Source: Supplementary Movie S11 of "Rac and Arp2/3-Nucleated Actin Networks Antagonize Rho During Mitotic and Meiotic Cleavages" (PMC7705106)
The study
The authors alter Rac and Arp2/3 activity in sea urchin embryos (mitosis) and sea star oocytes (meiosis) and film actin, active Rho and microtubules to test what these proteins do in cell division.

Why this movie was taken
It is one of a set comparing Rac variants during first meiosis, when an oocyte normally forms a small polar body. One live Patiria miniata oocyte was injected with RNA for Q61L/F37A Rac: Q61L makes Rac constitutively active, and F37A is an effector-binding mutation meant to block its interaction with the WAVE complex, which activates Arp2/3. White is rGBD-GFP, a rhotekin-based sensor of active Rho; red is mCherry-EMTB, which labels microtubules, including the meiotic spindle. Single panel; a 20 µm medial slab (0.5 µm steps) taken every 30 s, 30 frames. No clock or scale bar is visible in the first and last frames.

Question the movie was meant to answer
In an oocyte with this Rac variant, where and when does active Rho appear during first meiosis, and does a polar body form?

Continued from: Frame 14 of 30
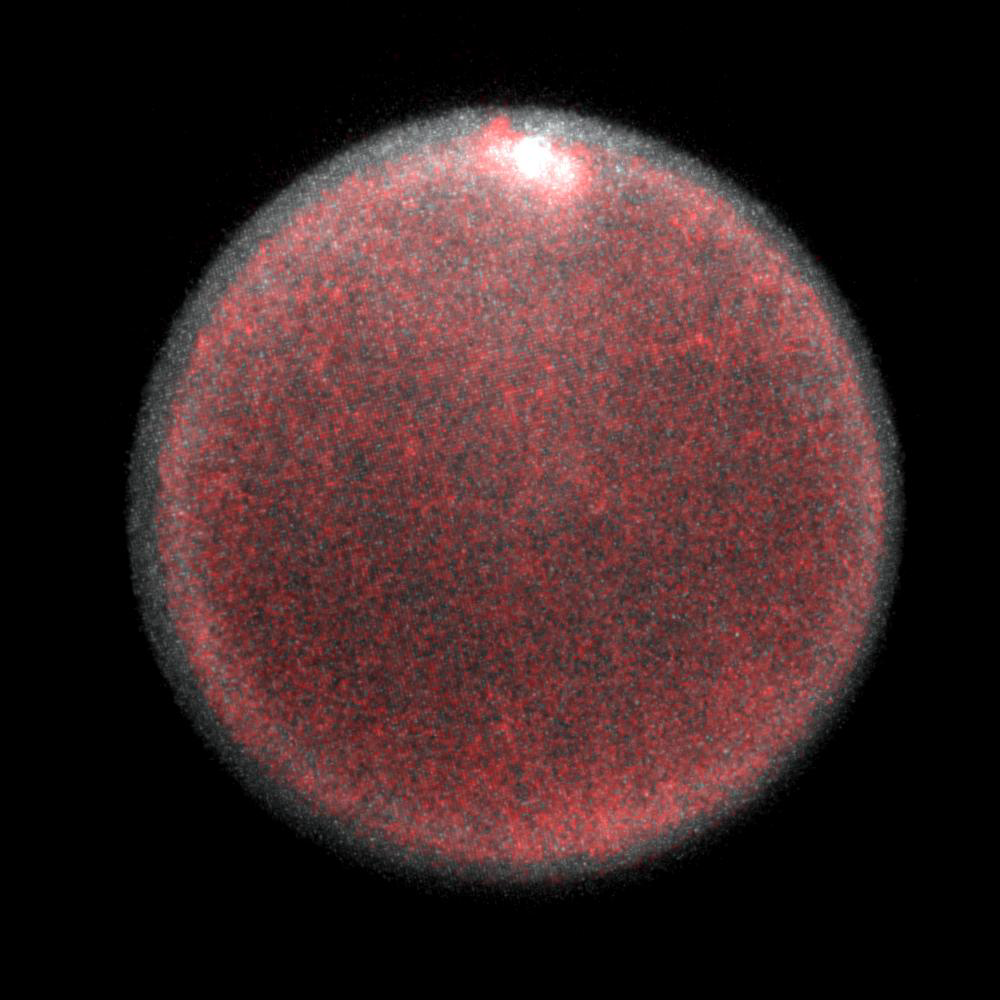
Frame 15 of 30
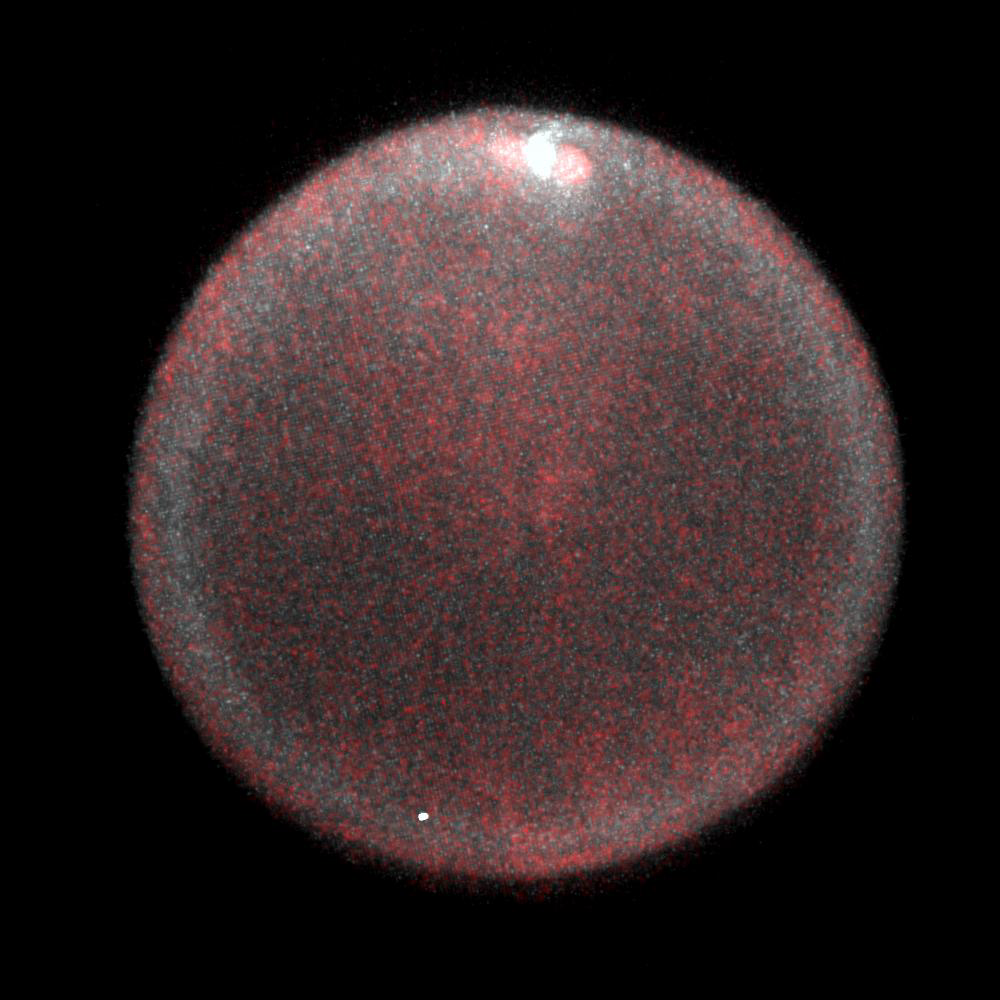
The Rho zone has condensed into a compact, intense focus squarely between the two spindle halves, as expected if an actomyosin furrow or ring is tightening around the midzone. The rGBD that overlapped both EMTB masses a frame earlier has pulled into the gap, leaving the deeper mass as a clean, rounded body beside it. Fainter rGBD between the focus and the animal surface could be the cortex feeding into an ingression, but a small ring viewed edge-on would look similar in projection.

The spindle itself has probably not turned. The EMTB tip near the surface is gone, and the masses lie nearly side by side, the outer one only slightly higher. EMTB speckle still fills the oocyte but is weaker, and in the previous frame it also stopped short of the rGBD rim, so a brief detection or display change probably produced that tip.

The oocyte's outline is essentially unchanged, and no polar body protrudes. Rho is focusing, but successful cytokinesis is not yet shown.

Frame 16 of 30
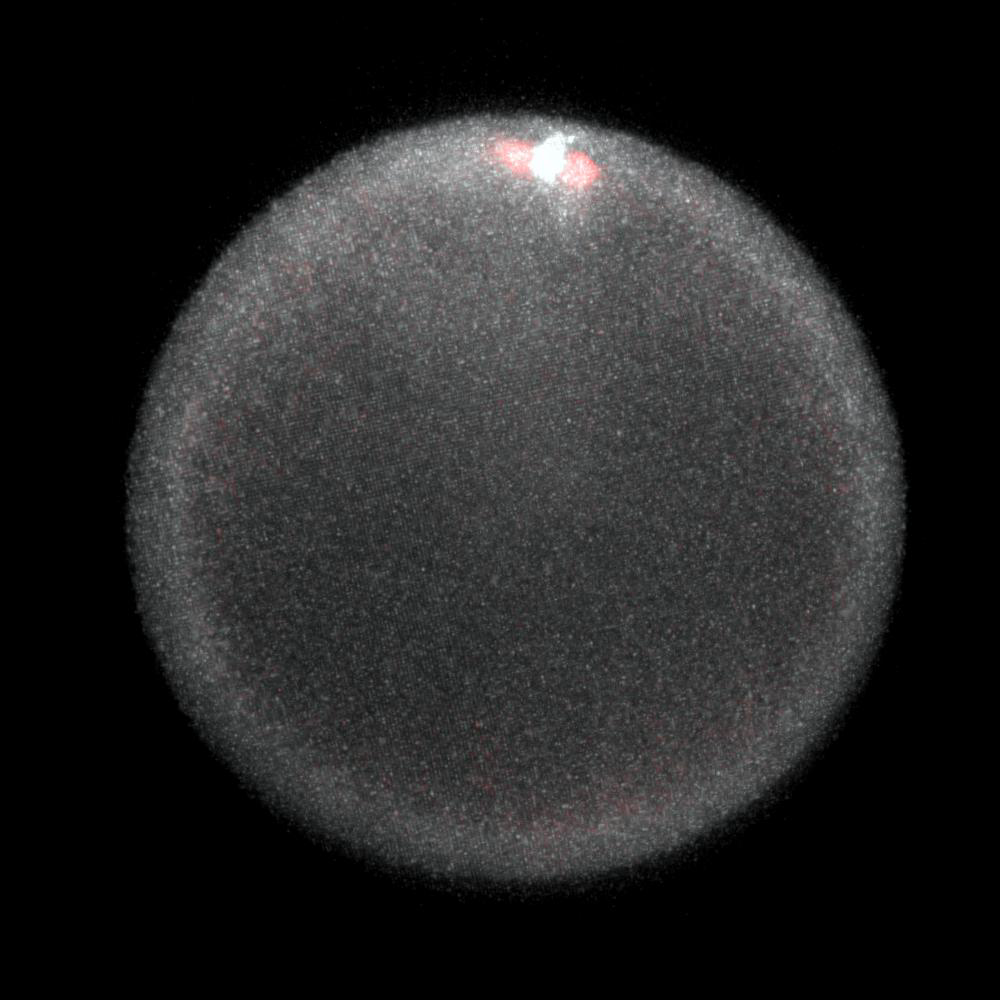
The Rho zone persists as a plug across the spindle midzone and now connects more clearly to the animal surface, as expected if cortex is folding in between the two chromosome sets. A short, bright rGBD extension rises from the focus toward the surface, and the focus itself reaches the inner side of the spindle axis, touching both EMTB masses. Rho therefore spans the gap in projection, but an ingressing furrow, a small ring seen edge-on and strong signal from other depths would look alike here.

Both EMTB masses keep their spacing and tilt, with one only slightly nearer the surface, so the spindle gains no outward rotation. The small shift of masses and focus follows the animal surface, which has lowered slightly as the oocyte shortens and widens a little. That is probably mild cortical flattening or rolling, not spindle movement.

The oocyte-wide EMTB speckle has vanished again, so it was not microtubule assembly. No polar body protrudes; sustained Rho activity has not yet visibly produced one.

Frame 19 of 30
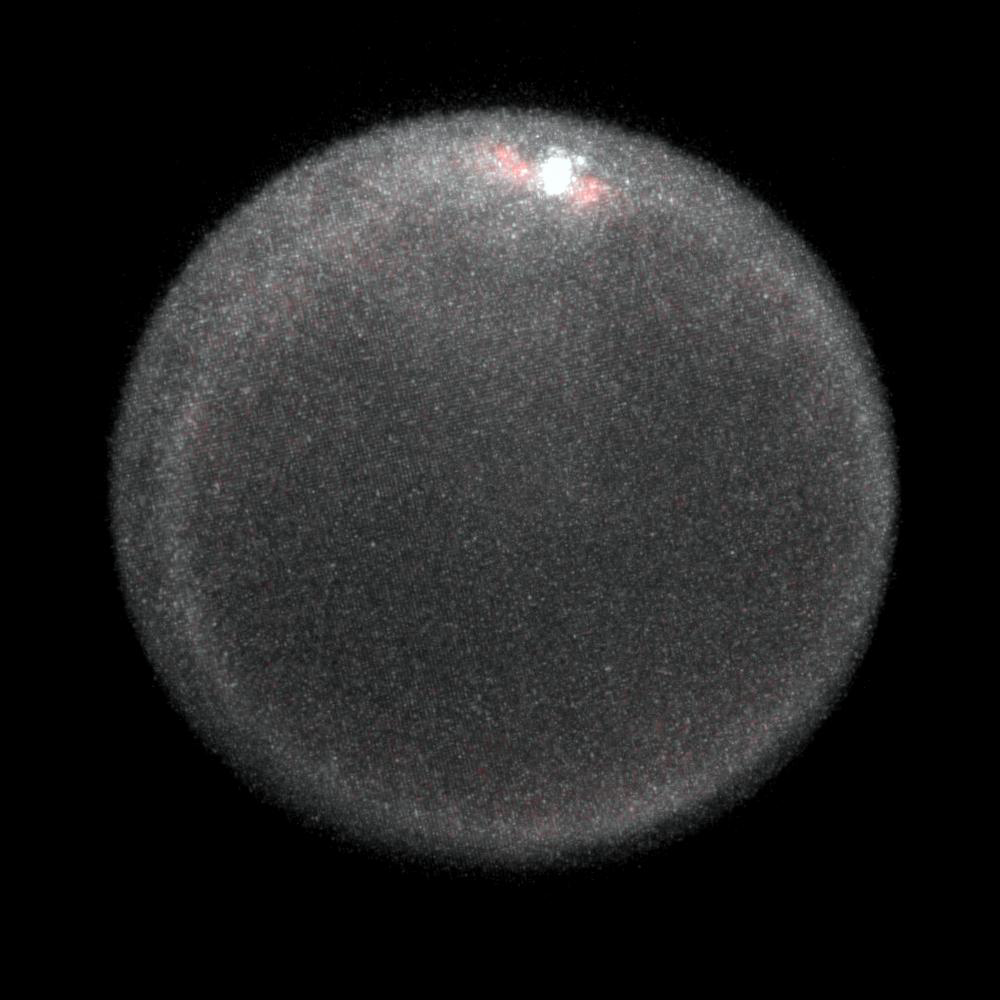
The Rho zone is condensing into a rounder, deeper plug at the anaphase midzone, probably as furrow membrane closes between the spindle halves or retreats inward without completing a cut. The rGBD bridge toward the animal surface has weakened to a small side spot, while the focus stays locked between the two EMTB masses.

For the first minute, the spindle and Rho focus only followed the animal surface as the oocyte shortened and widened slightly. In the last 30 seconds the surface rose again while the focus and both masses sank away from it. Ingression could contribute, but because everything sank together and the peripheral haze broadened on one flank, rolling that moves the animal pole off the profile is at least as likely. The steeper spindle line is equally ambiguous.

The EMTB masses are smaller and more ragged, perhaps from microtubule disassembly, though this signal has fluctuated before. Rho remains intensely active, yet no polar body protrudes.

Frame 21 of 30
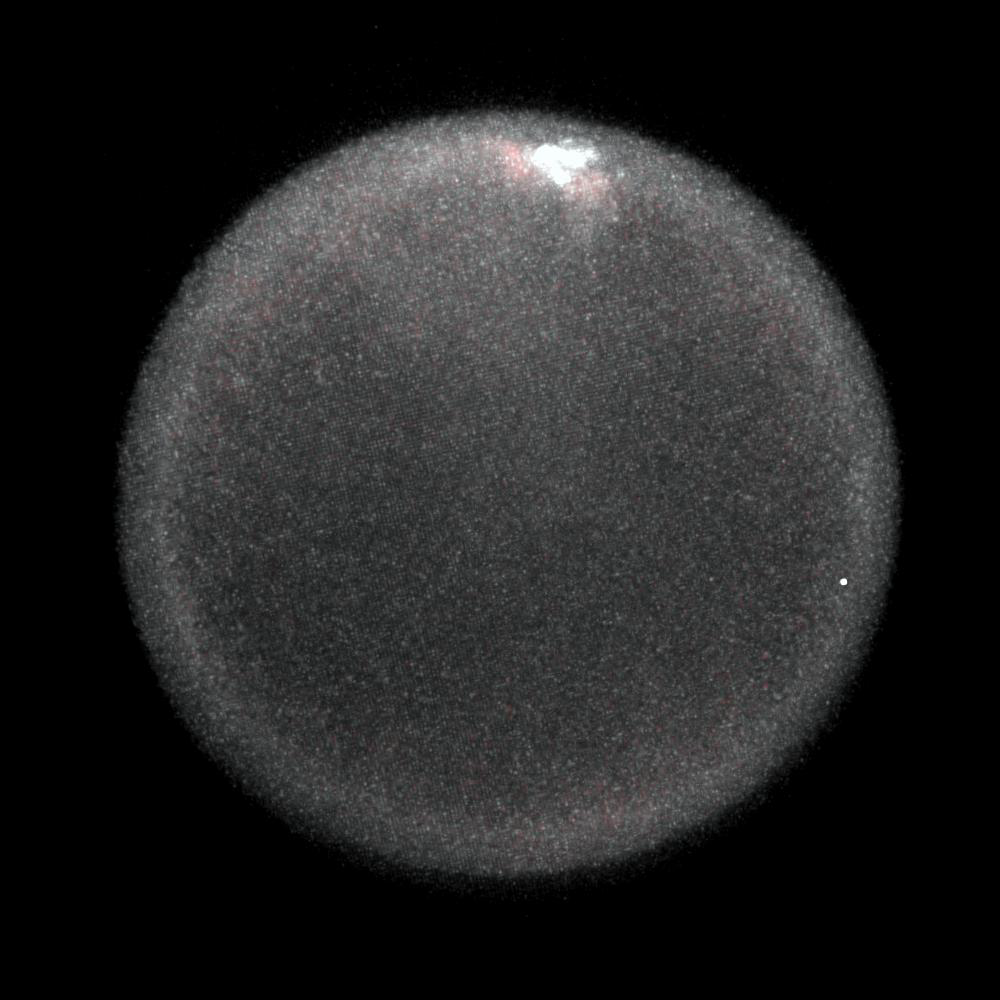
The Rho zone has reopened toward the animal cortex, probably because the furrow is relaxing outward or a small contractile ring is turning into a less edge-on view. The rGBD plug stays compact between the spindle halves for the first 30 seconds. In the next 30 it becomes a larger, irregular wedge that spreads toward the surface and over the deeper EMTB mass, with a narrower tip still in the midzone. This weakens the idea that the plug was steadily closing into a cut.

Rolling explains part of the change. The broad peripheral haze on one flank has narrowed again as the oocyte becomes slightly rounder, so the earlier sinking was probably mostly rolling. But the deeper mass hardly moves while Rho shifts outward, so Rho has also been redistributed locally.

Both EMTB masses have become fainter and more diffuse, to roughly half their earlier brightness. The loss also shows outside the brightest rGBD and without a change in the surrounding EMTB speckle, so masking or display scaling is a poor explanation; late-anaphase microtubule disassembly is more likely. A faint rGBD haze reaches inward from the deeper mass, but EMTB does not follow it, so it is probably soluble probe rather than microtubules. No polar body protrudes.

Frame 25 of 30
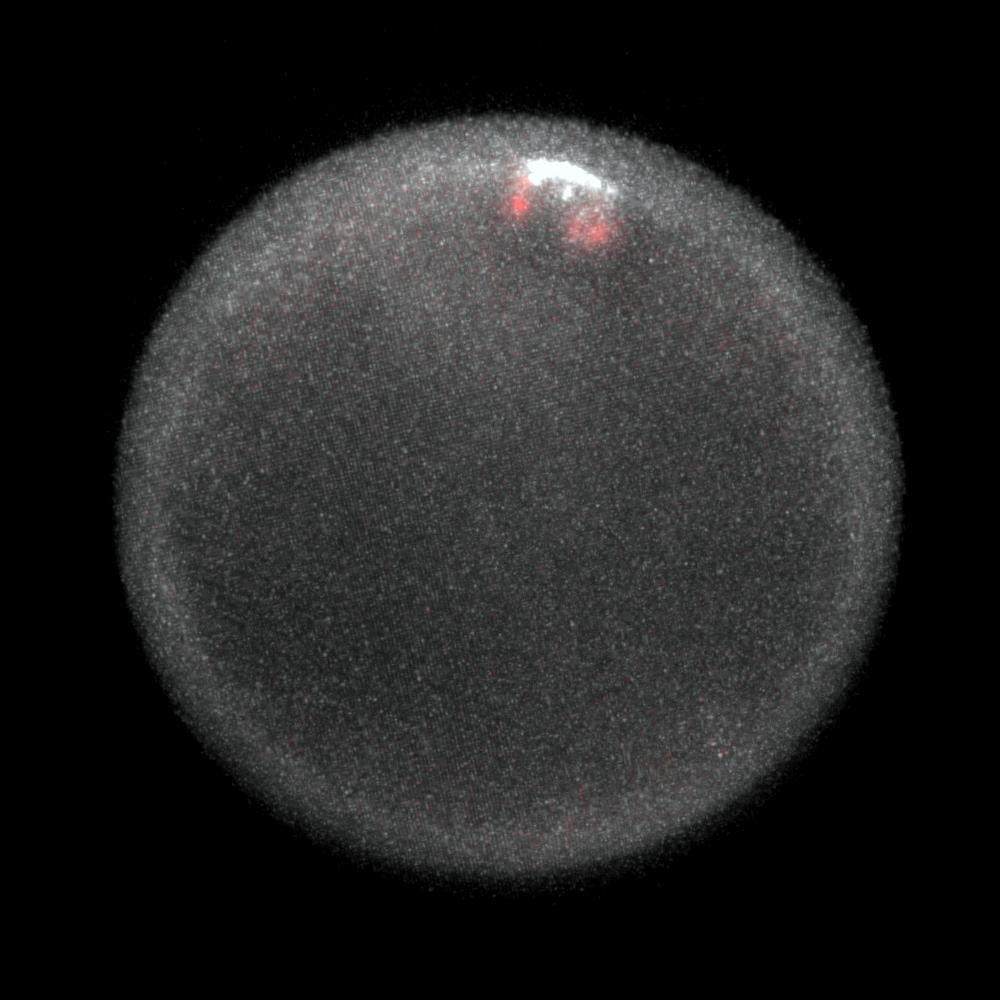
The furrow is probably regressing, with Rho activity withdrawing from between the chromosome sets to the cortex above them. The rGBD wedge first broadens over the deeper spindle half for about a minute. It then condenses into a thin arc over both halves, curved like the cell surface, and its spur into the midzone shrinks. Both EMTB masses sink together, farther than Rho or the surface, with spacing and tilt nearly unchanged. Both therefore appear to remain on the cytoplasmic side of active Rho, as expected if cytokinesis fails. The arc sits inside the outline, so the pole has probably tipped out of profile, and a tilted ring could still project this way.

The EMTB masses recover steadily from their dim state and are again bright and compact. The surrounding EMTB speckle stays level and few of these pixels are hidden by rGBD, so microtubules are probably reassembling around the two poles after a partial disassembly, although movement of the masses within the slab may contribute. The oocyte is only marginally wider, and no polar body protrudes. Rho persists, but its activity apparently is not producing a productive cut.

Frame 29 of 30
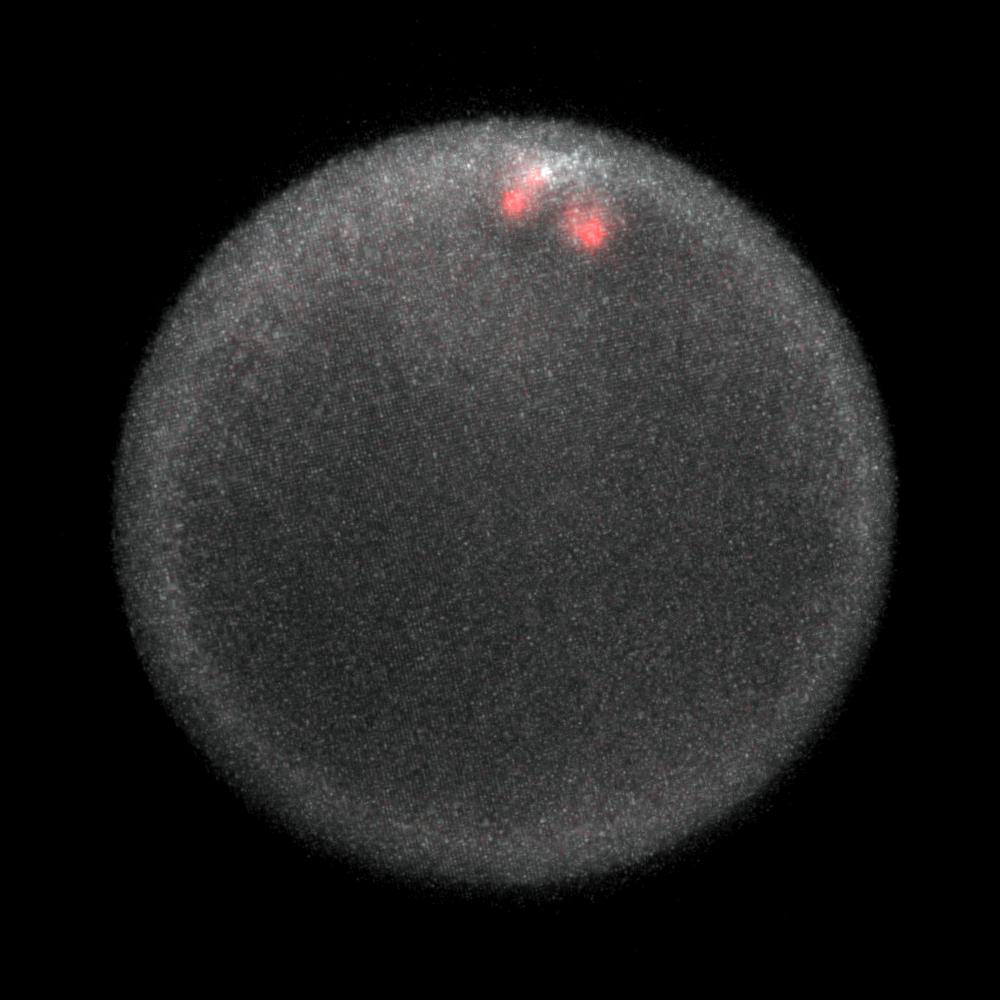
The oocyte is now switching off its Rho zone, probably ending first meiotic cytokinesis without cutting off a polar body. The rGBD arc shrinks step by step over two minutes. It fades first above the deeper spindle half, loses its spur into the midzone, and leaves only weak signal beside the shallower half. The peripheral haze persists, so bleaching alone is a poor explanation. Midzone signals that sustain Ect2 are probably decaying.

Both EMTB masses brighten while keeping nearly the same spacing. Little speckle rises elsewhere, so this is probably more than a display change; uncovering by fading rGBD contributes, and microtubules may be regrowing for meiosis II. The shallower mass also extends toward the cortex, perhaps where its pole remains anchored.

Both masses remain within a smooth, slightly rounder outline, supporting furrow regression, although a tilted polar body could be hidden. In this oocyte, active Rac with the F37A mutation permitted strong, transient Rho activity, but no visible polar body.

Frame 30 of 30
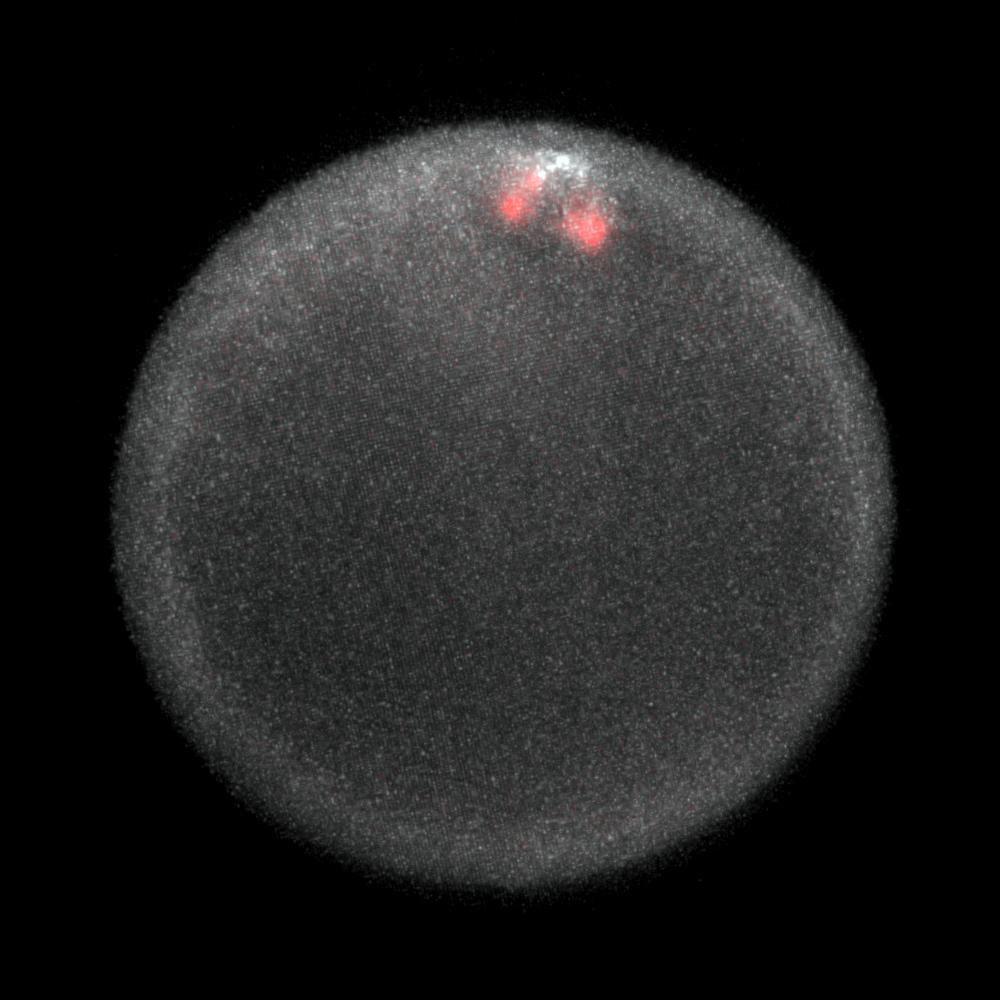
The oocyte still has a little active Rho at the animal cortex when the movie ends, so the zone is nearly but not completely off. Within 30 seconds the weak rGBD remnant brightens into a small patch above the gap between the two EMTB masses, reaching the cortical extension of the shallower one. This only restores the level of about a minute earlier, far below the arc of two and a half minutes ago, so the overall decline stands. A single upward step could be a Rho pulse, since cortical Rho in dividing starfish and frog cells is excitable (PMC9206115). It could equally be a small roll bringing the patch into better view, because the masses are now slightly more level.

The patch stays on the cortical side of both masses, with no spur into the midzone, so Rho is not visibly rebuilding a furrow. Both masses keep nearly the same spacing inside a smooth outline. In this single oocyte, active Rac with F37A did not prevent a strong, midzone-focused Rho zone, but no polar body is visible by the end. A later or out-of-view one cannot be excluded.

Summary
In a sea star oocyte, the meiotic spindle sits under the animal pole. At anaphase it normally directs RhoA to drive a small actomyosin ring around its outer pole, pinching off a polar body. Here the spindle began as one compact EMTB body lying nearly parallel to the cortex (0 min) and split into two masses by 2.5–3 min, probably anaphase I. A weak rGBD rise crossed the cortex meanwhile, peaking on the vegetal side at about 2 min, at the equator at 3 min and at the animal pole at 4 min, as the oocyte lengthened and then flattened: probably a Rho contraction wave. By 4 min rGBD was intense at the cortex over the gap. From 5.5 to 7 min Rho condensed between the spindle halves, probably as a furrow folded in, although a tilted ring could project similarly. The plug lasted until about 9.5 min, opened outward at 10 min and became a cortical arc by 12 min, then faded almost completely by 14 min. EMTB dimmed to about half by 10 min and then recovered. The masses moved apart from about 7% to 10% of the oocyte's diameter, but both stayed within a smooth outline, so the furrow probably regressed.

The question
The movie answers where and when Rho appears, and mostly answers the second part. Active Rho sweeps weakly from the vegetal to the animal cortex at about 1–4 min, builds above the separating spindle halves at 3–4.5 min (frames 7–10), focuses at the midzone by 7 min (frame 15), and returns to the cortex by 12 min (frame 25). No polar body is visible through frame 30, but one tipped out of profile, or forming later, cannot be excluded. In the companion movies, an oocyte with wild-type Rac shows a bright cortical Rho band at the animal pole and then a protruding polar body. One with Q61L Rac alone shows no such band, although Rho still gathers between its spindle halves. Thus the cortical wave and patch, rather than midzone Rho, distinguish this oocyte from Q61L alone, consistent with F37A relieving Rac's block on cortical Rho. These are single cells, without an actin label here.

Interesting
1. The anaphase spindle stays nearly parallel to the cortex. A spindle standing perpendicular to a round oocyte should point along a radius in any view, so projection does not readily explain this. In the companion movies, Q61L Rac alone leaves the spindle radial, whereas Q61L Rac with the Arp2/3 inhibitor CK-666 gives a similarly parallel spindle with Rho over both halves. Reduced Arp2/3 activation under active Rac might therefore misorient the spindle and so prevent a polar body. Confidence is moderate for the orientation and low for the cause, with one oocyte each. Scoring spindle angle in 3D across many oocytes would test it.

2. Rho enters the midzone, then withdraws while both spindle halves remain inside. Cortical Rho activation may be restored while ingression or closure fails downstream, perhaps through weak actin or myosin. Confidence is moderate for Rho withdrawal and low for the cause. Membrane, F-actin and myosin markers would show whether a furrow forms and regresses.

3. The EMTB masses dim by about half as the Rho plug opens, then become brighter than before as Rho fades. This could be anaphase disassembly followed by microtubule regrowth for meiosis II, and the CK-666 oocyte shows a similar dip and recovery. Confidence is moderate for the change and low for its meaning, since the oocyte rolls and EMTB display jumps in a few frames. Longer imaging with labelled chromosomes, until a second spindle forms, would test it.

